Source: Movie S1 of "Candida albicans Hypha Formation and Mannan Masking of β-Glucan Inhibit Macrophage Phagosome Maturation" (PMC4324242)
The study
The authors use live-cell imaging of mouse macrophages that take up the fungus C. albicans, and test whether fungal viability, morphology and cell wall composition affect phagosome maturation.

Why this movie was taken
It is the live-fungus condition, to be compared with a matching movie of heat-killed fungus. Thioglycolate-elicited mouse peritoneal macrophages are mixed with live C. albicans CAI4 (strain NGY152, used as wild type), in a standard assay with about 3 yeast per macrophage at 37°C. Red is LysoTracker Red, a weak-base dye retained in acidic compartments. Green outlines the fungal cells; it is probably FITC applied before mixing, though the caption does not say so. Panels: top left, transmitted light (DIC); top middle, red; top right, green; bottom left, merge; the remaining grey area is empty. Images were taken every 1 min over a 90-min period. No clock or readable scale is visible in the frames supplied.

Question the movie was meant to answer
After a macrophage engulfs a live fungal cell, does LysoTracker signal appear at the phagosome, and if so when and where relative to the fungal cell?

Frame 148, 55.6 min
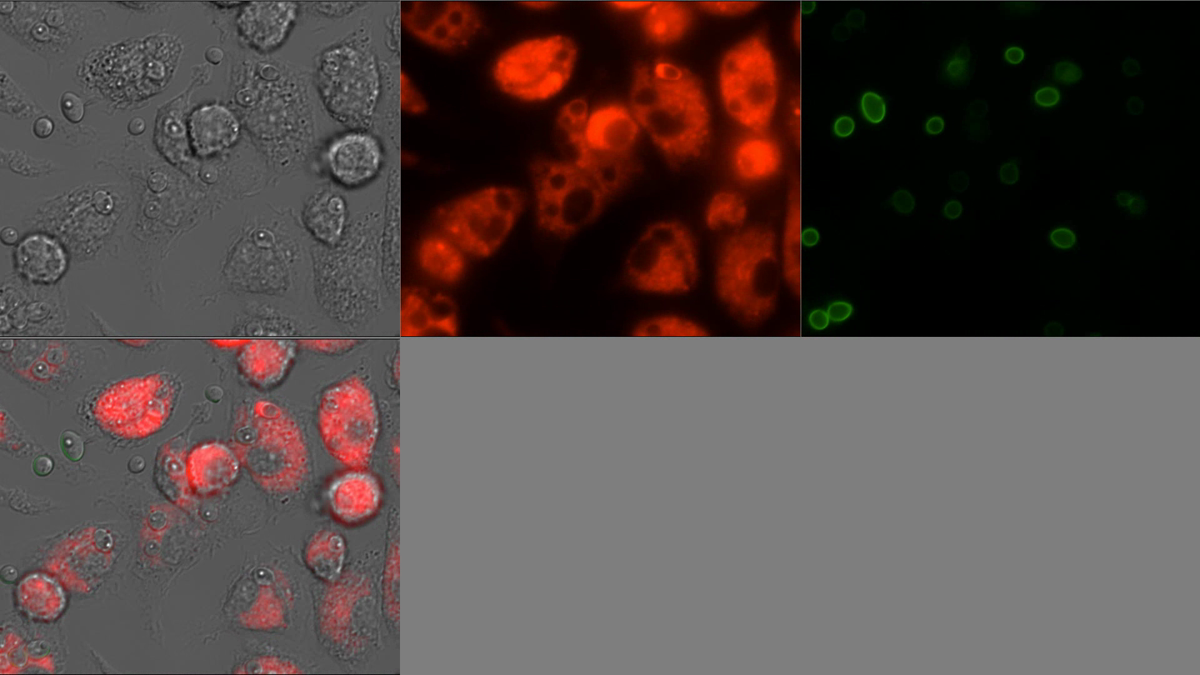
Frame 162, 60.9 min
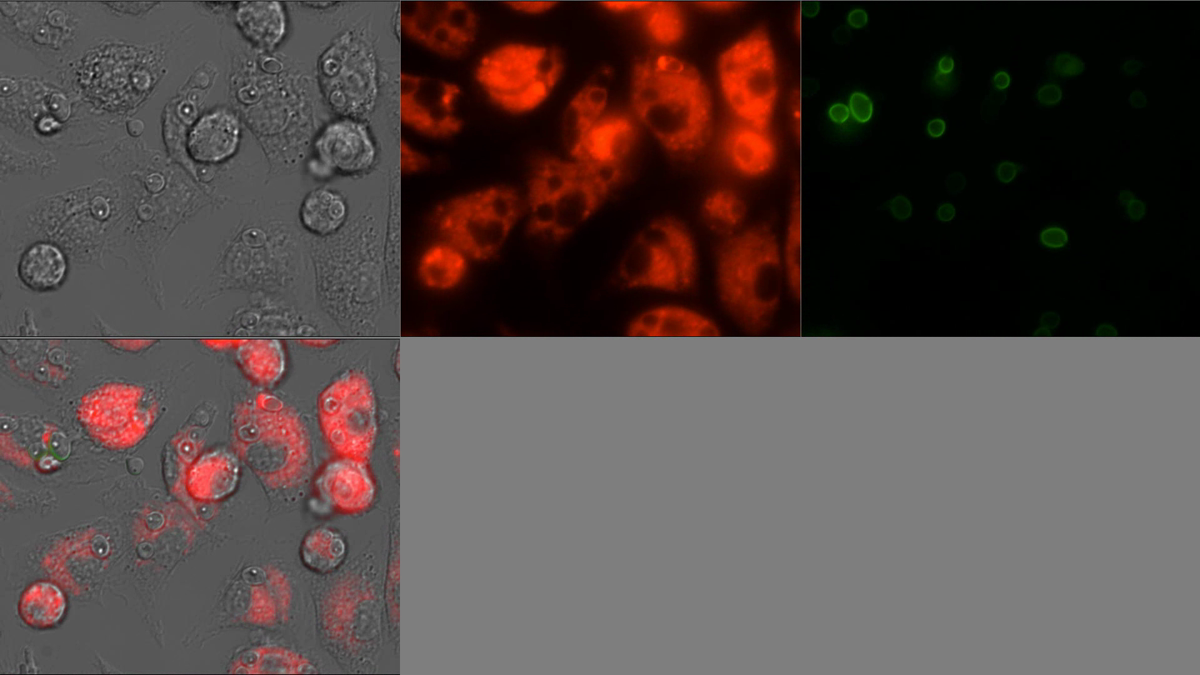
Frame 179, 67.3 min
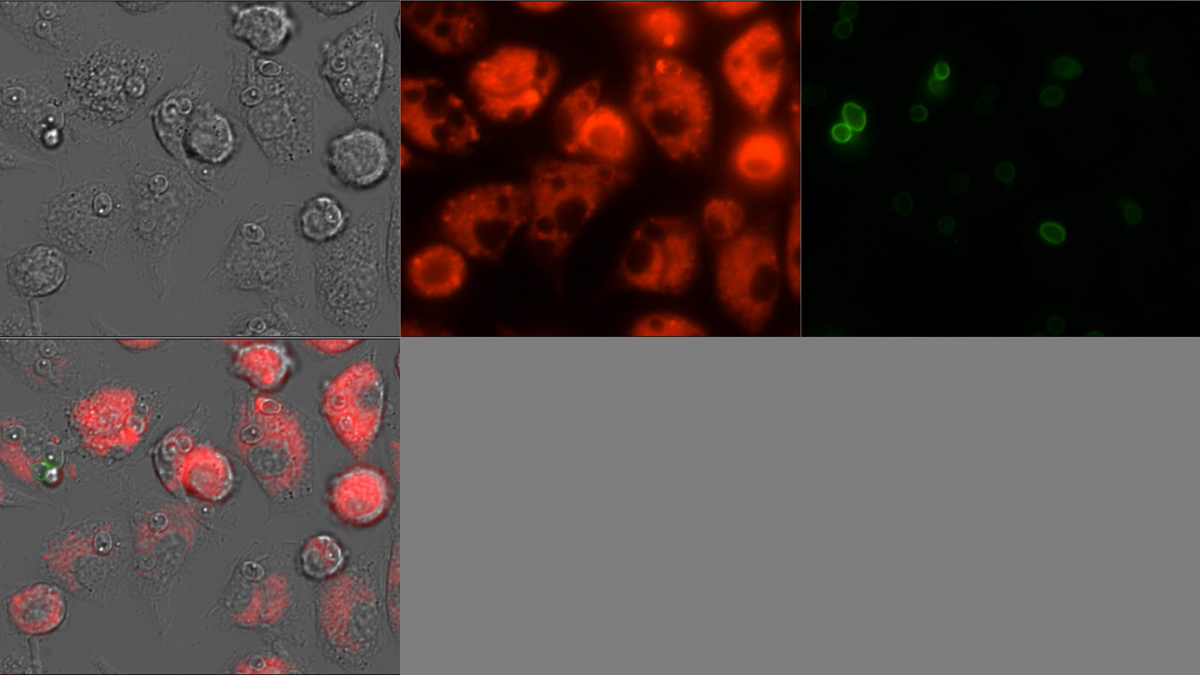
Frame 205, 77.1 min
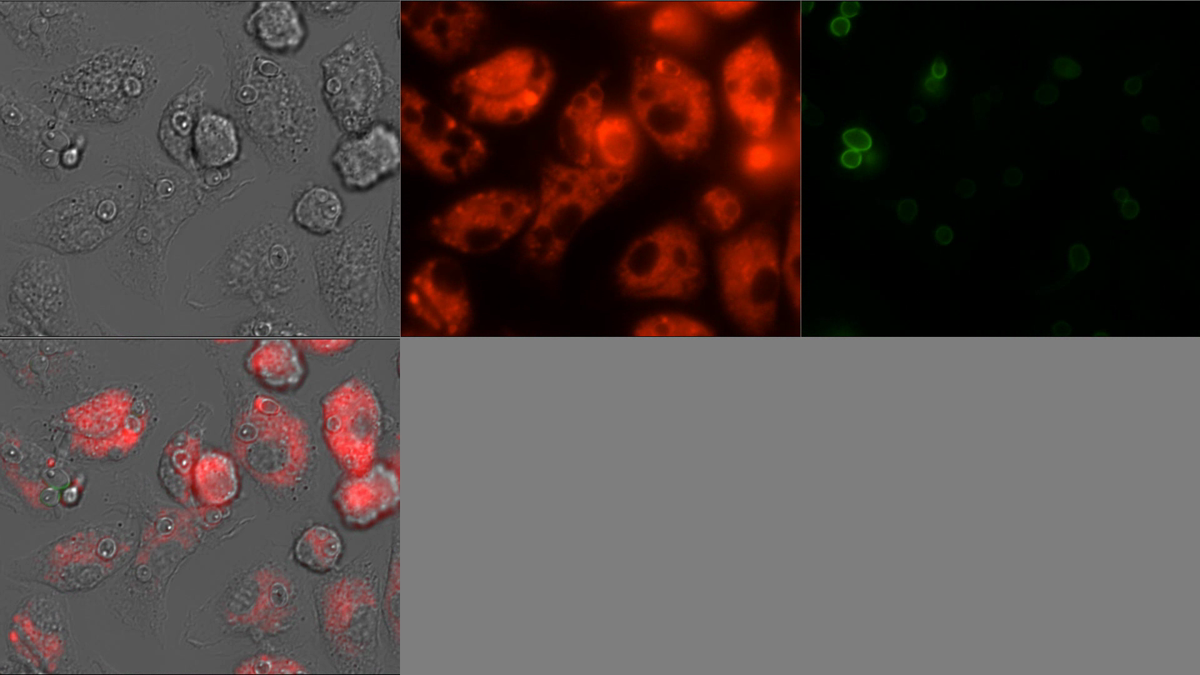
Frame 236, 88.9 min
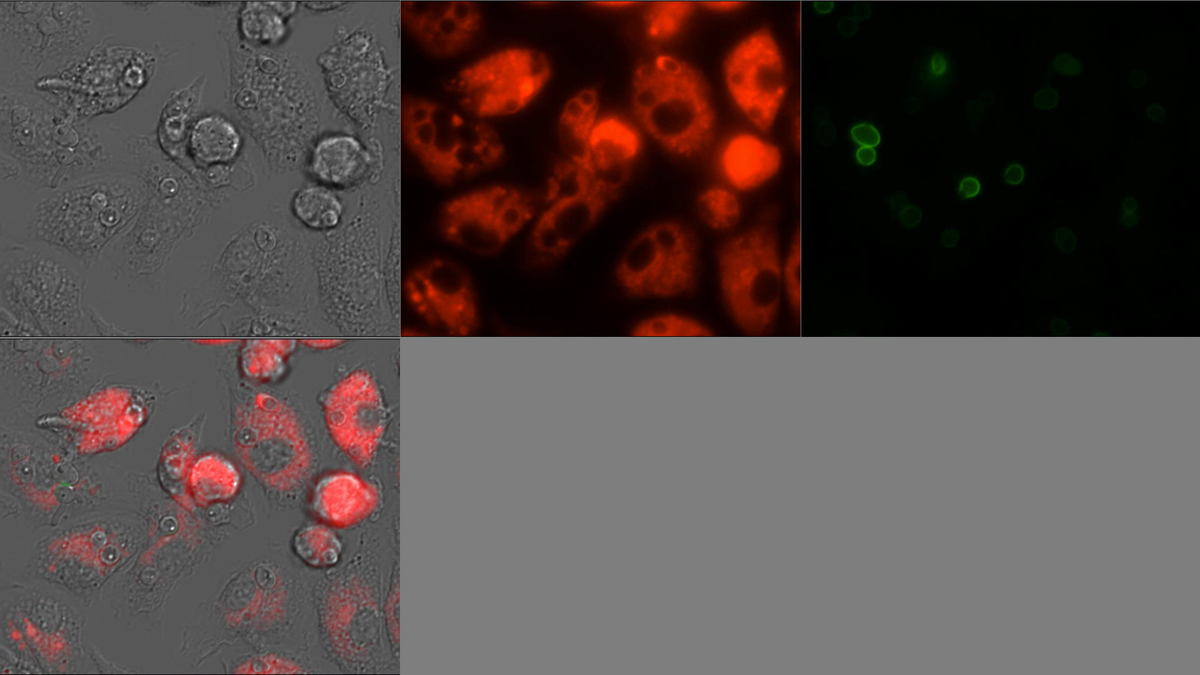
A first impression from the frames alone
Single dimmed yeasts flash bright and dim again while neighbours in the same macrophage stay dim. Frames: walls that had lost most of their label after uptake regain it abruptly for one to a few minutes. Examples are the newest yeast at 49-52 min, and an older yeast, faint since about 33 min, at 78.3 and 88.1 min. Outlines stay sharp and adjacent yeasts do not follow. Established: FITC is quenched by acid, and pH flashes have been described for phagosomes holding growing C. albicans (PMC6134096). Inference: each phagosome leaks protons and recovers on its own. The unexplained part is recurrence in one compartment over tens of minutes without an obvious filament beside every flashing yeast. LysoTracker at the same gaps shows little matching change.

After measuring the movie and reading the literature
Acidity lost and regained around live yeast
Within minutes of being swallowed by macrophages, some live Candida yeasts brighten abruptly and dim again, some of them several times, as if the compartment around each one briefly lost its acidity and recovered it, while neighbours and dead yeasts in a matching movie do not.

Three limits come first. FITC is not ratiometric here, there is one live movie, and no leak marker was used. Loss of acidity is therefore inferred, and its cause is untested.

A yeast in a macrophage loses its green wall label as the compartment acidifies, because acid quenches FITC (established). In this movie the dimming is repeatedly reversed: about 29 abrupt brightenings on about 12-13 internalised yeasts, 2.4-fold at the median and up to 8.6-fold, mostly over one or two images (final merging by eye). One yeast, long dim, rises from 12 to 103 and ten minutes later from 9 to 100. Another flashes six times. Most dim track pieces show no flash, so this is not general.

It is not focus or illumination. Free yeasts are steady, 53 of 56 neighbour comparisons show no change, and outlines stay sharp. In the heat-killed movie, with a comparable number of dim observations, the only hit is an out-of-focus yeast drifting past. That is one movie, and its label is brighter.

Three features extend the report. First, 24 of 30 flashes end in a trough below the earlier level and brightness then climbs, resembling the course after uptake in two yeasts. Second, the LysoTracker hole deepens in 25 of 30 events, so the reader's "little change" needs correction. The effect is small: 14% with a narrow mask, 5-7% with a wide one, and weaker when compared with afterwards. Third, some yeasts carry a dim green tail. Of three measured, one fades during the flash while the wall brightens and is then gone; one is unchanged during the flash and gone afterwards; one is too weak. This hints at escape of contents or collapse of a tubule, but does not establish it.

The best explanation is transient loss and recovery of acidity in single phagosomes. A proton leak without an opening, an opening to the cytosol and brief reconnection to the medium all remain possible.

I found no report of this in the source text read or in Fig. 1, which shows this experiment; other figure images were not opened. The phenomenon is known in kind: Westman et al. described repeated pH flashes with dye leakage and attributed them to hyphal stretching, recorded at 3 h. What is left as new is timing, about 5-27 min after uptake in four yeasts, and the repeated trough and climb. Short or out-of-focus germ tubes cannot be excluded; thin ones are visible beside some flashing yeasts.

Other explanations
1. Focus or illumination jump: extracellular and neighbouring yeasts are steady, rings sharp. About 3%.
2. Tracking swap or passing bright yeast: the same DIC body is there before, during and after; it explains the one killed hit. About 2% for the set.
3. Proton leak or pump failure with an intact membrane: fits wall and LysoTracker. Against it, the track 16 tail fades while the wall brightens; track 79 does not discriminate, because its tail is unchanged in the flash and low afterwards, when strong quenching could hide it. About 35%.
4. Brief reconnection to the medium: fits recovery of brightness; not separable here. About 20%, overlapping the opening reading.
5. Fungal ammonia: may drive slow climbs; too slow for one-image rises. About 5%.
6. Tails are tubules that collapse, or a germ tube leaving focus, not leaking lumen: open. Thin filaments are seen in DIC beside some flashing yeasts; none clear at the track 16 tail.
7. Live and killed yeasts differ in label (killed cells are stained throughout and brighter), so the control is not perfect; a flash should still be visible against dim levels near 20-40.

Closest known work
PMC6134096 (Westman 2018; opened by keyword): "pH flashes" in phagosomes holding C. albicans, up to 6 per phagosome, attributed to hyphal stretching and repair; lumen dye leakage; yeast-locked cells stay acidic over 4 h. Same: repeated reversible alkalinisation in single phagosomes. Differs: ratio pH, RAW cells, IgG-opsonised, flashes recorded at 3 h with hyphae. Left as new: first flashes about 5-27 min after uptake (4 yeasts) in primary macrophages, and the trough with slow climb in 24 of 30 events.
PMC7713255 (commentary on Westman 2020; opened): lysosome fusion maintains the phagosome as the fungus grows; no pH flashes in the passages read.
PMC4363425 (Rab14, same group; opened): no FITC flashing in the passages found.
PMC8755444 (abstract only): candidalysin causes calcium oscillations and ESCRT repair in epithelial cells.
PMC3953444 (abstract only): fungal neutralisation of the phagosome.

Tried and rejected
First detection threshold was too high and found nothing; corrected. Double detections of large rings inflate counts; merged partly by code, partly by eye. Sector and fixed-mask tail measures were contaminated by ring halo, so a distal band was used; even there track 79 shows no fall during the flash. The code's uptake calls for tracks 34 and 63 in a check were wrong (they were re-quenching after flashes): track 34 was re-timed from its trace, track 63 dropped. Sustained brightenings (tracks 26 and 55) excluded. Periodicity not claimed. Synchrony not found. S3/S4 scan caught only drifting extracellular yeasts.

